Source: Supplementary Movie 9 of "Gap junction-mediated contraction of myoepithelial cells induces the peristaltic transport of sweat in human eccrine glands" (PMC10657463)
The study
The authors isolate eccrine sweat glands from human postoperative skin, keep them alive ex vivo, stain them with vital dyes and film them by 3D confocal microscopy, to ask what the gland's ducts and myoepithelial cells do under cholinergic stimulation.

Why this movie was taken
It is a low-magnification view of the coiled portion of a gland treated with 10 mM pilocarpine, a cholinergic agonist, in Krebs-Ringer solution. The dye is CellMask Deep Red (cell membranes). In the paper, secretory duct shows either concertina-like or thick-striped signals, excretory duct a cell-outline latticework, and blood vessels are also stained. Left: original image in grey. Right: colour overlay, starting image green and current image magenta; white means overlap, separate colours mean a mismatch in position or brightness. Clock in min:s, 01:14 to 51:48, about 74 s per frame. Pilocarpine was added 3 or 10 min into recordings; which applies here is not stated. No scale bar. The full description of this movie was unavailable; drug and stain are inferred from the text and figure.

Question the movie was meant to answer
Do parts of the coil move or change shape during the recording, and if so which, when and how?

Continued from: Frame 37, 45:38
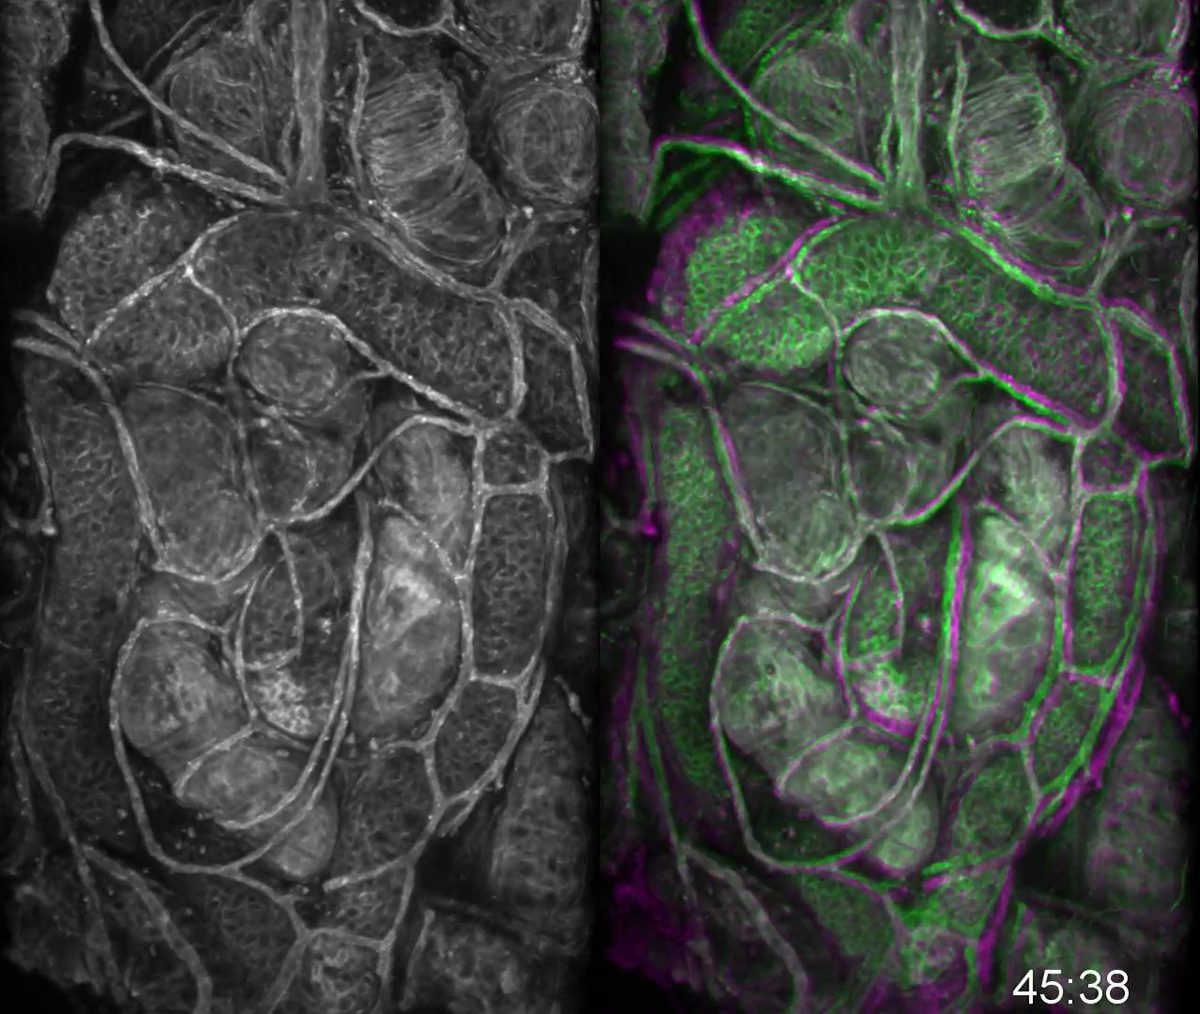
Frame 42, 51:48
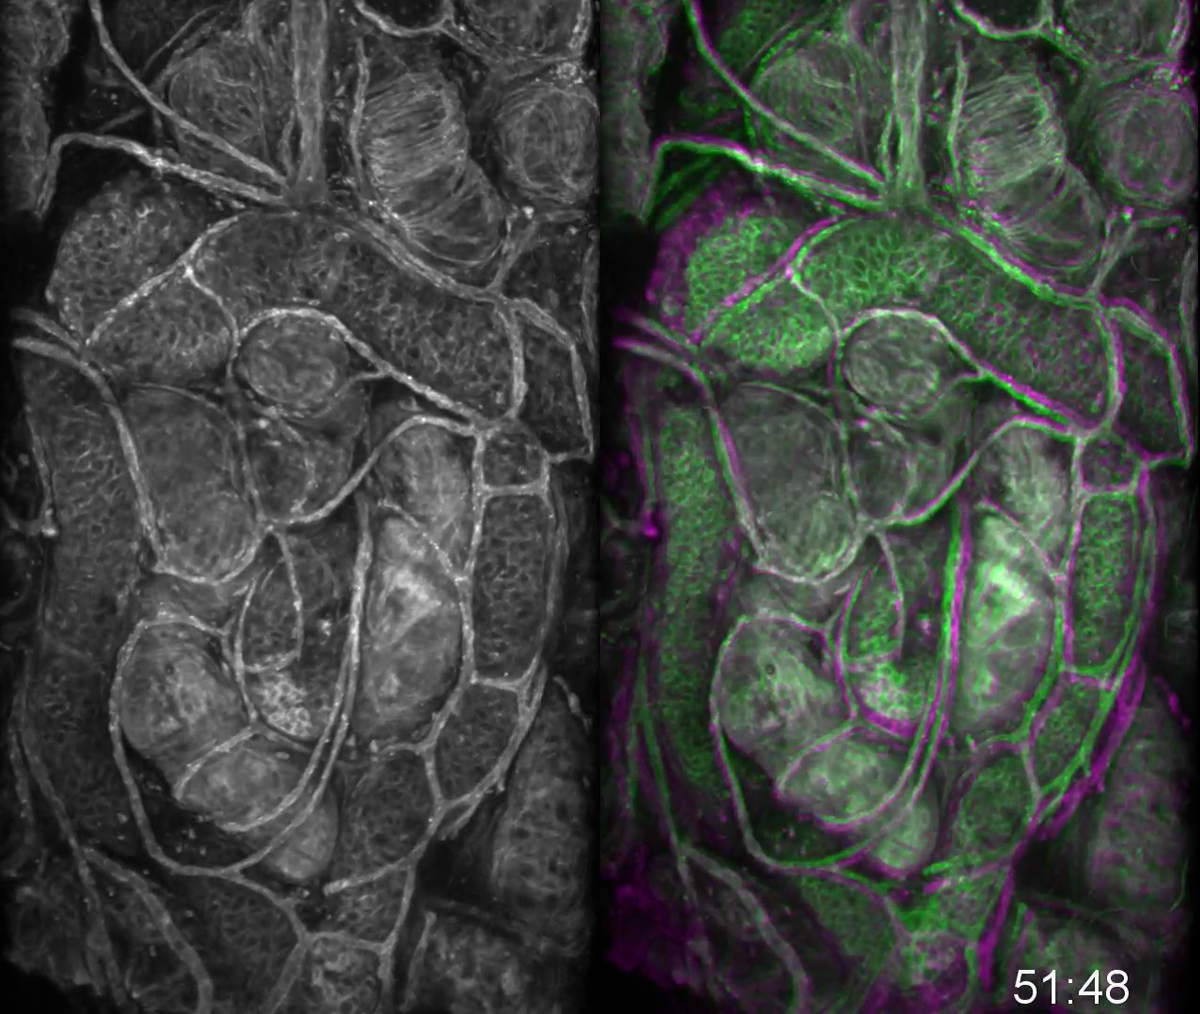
The excretory duct is still creeping outward when the recording ends, so its distension has slowed but not stopped. The arch's rounded end, the central U-bend, the flank on the arch's far side and the duct at the coil's far end all make small gains, while the flank below the arch's rounded end is nearly steady. Lattices remain continuous, so the epithelium stretches without visible tearing.

Over the whole movie, parts of the secretory coil shortened or shrank first and the duct enlarged afterwards. The thick-striped stretch beside the vessel trunk shortened by 4 to 7% up to about 11 min and has relaxed only slightly by the end. The tubule on the arch's rounded-end side stayed drawn in, and the central loops shrank at 11 min and recovered, one of them narrowing again late. The visible surfaces of the flanking ducts and the arch's rounded end grew by roughly a quarter to more than a third. Myoepithelial cells are known to wrap the secretory tubule and not the excretory duct, so the duct's enlargement is best explained as passive filling, probably by fluid from the secretory coil. Epithelial swelling remains possible.

The arch's middle moved from the start, before the earliest stated drug addition, so that part at least cannot be credited to pilocarpine. An untreated control, and optical sections through the lumen, would test the rest.

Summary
In an eccrine gland, secretory cells release fluid when muscarinic receptors are stimulated. Myoepithelial cells run along the secretory tubule, and the excretory duct carries sweat away and reabsorbs salt. In this coil two responses follow one another. First, the secretory tubule shortens. The thick-striped stretch beside the vessel trunk draws its stripes 4 to 7% closer between about 5 and 11 min. Between 09:52 and 11:06 the tubule on the arch's rounded-end side withdraws its margin and several central loops shrink together. The tubules near the trunk largely stay that way, whereas the central loops recover by about 30 min and one narrows again after 41 min.

Second, from about 12 min the latticed excretory duct enlarges. By 51:48 the visible surfaces of the flanking ducts and the arch's rounded end have grown by roughly a quarter to more than a third, the U-bend by less. The growth slows but never reverses or quite stops, and vessels shift with it. Myoepithelial contraction followed by filling of the duct is the likeliest reading, but the membrane dye shows neither fluid nor calcium. The middle of the arch drifted from the first minutes, before any stated drug addition.

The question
Yes, parts of the coil both moved and changed shape. Comparing 09:52 with 11:06 shows the secretory loops shrinking in one step. Comparing 01:14 with 08:38 shows the thick stripes bunching. From 16:02 to 51:48 the duct segments enlarge in different directions, while the arch's far limb hardly changes its size, so whole-sample drift cannot explain it. What remains open is the cause. An early start suits a drug addition at 3 min and the sudden step suits 10 min, but which applies is not stated, and no untreated control is shown for this coil. Brief contractions could fall between frames.

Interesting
The duct enlarges within minutes of the secretory coil's contraction. This looks like a pump and its outflow pipe, with sweat pressed or secreted into a duct that then distends. I am confident of the order, moderately of the cause. A luminal tracer with optical cross-sections, with and without the muscarinic blocker atropine, would test filling.

Contraction differs along one tubule. The thick-striped stretch shortens while the finely striped stretch beside it hardly changes, and central loops relax while those near the trunk stay tight. Local differences in myoepithelial density, innervation before isolation or coupling between cells might explain it. My confidence in the difference is good, but low for the reason. Labelled myoepithelium with a calcium reporter and a contraction inhibitor would help.

Distension is also uneven. The duct stretches that enlarge also lose brightness, while the arch's far limb keeps both size and brightness. Thinning of a stretched wall could explain this, though depth changes might contribute. Measuring wall thickness and lumen area in the same segments would separate them. Vessels bow with the advancing duct, suggesting firm contact or shared matrix, which mild matrix digestion could test.

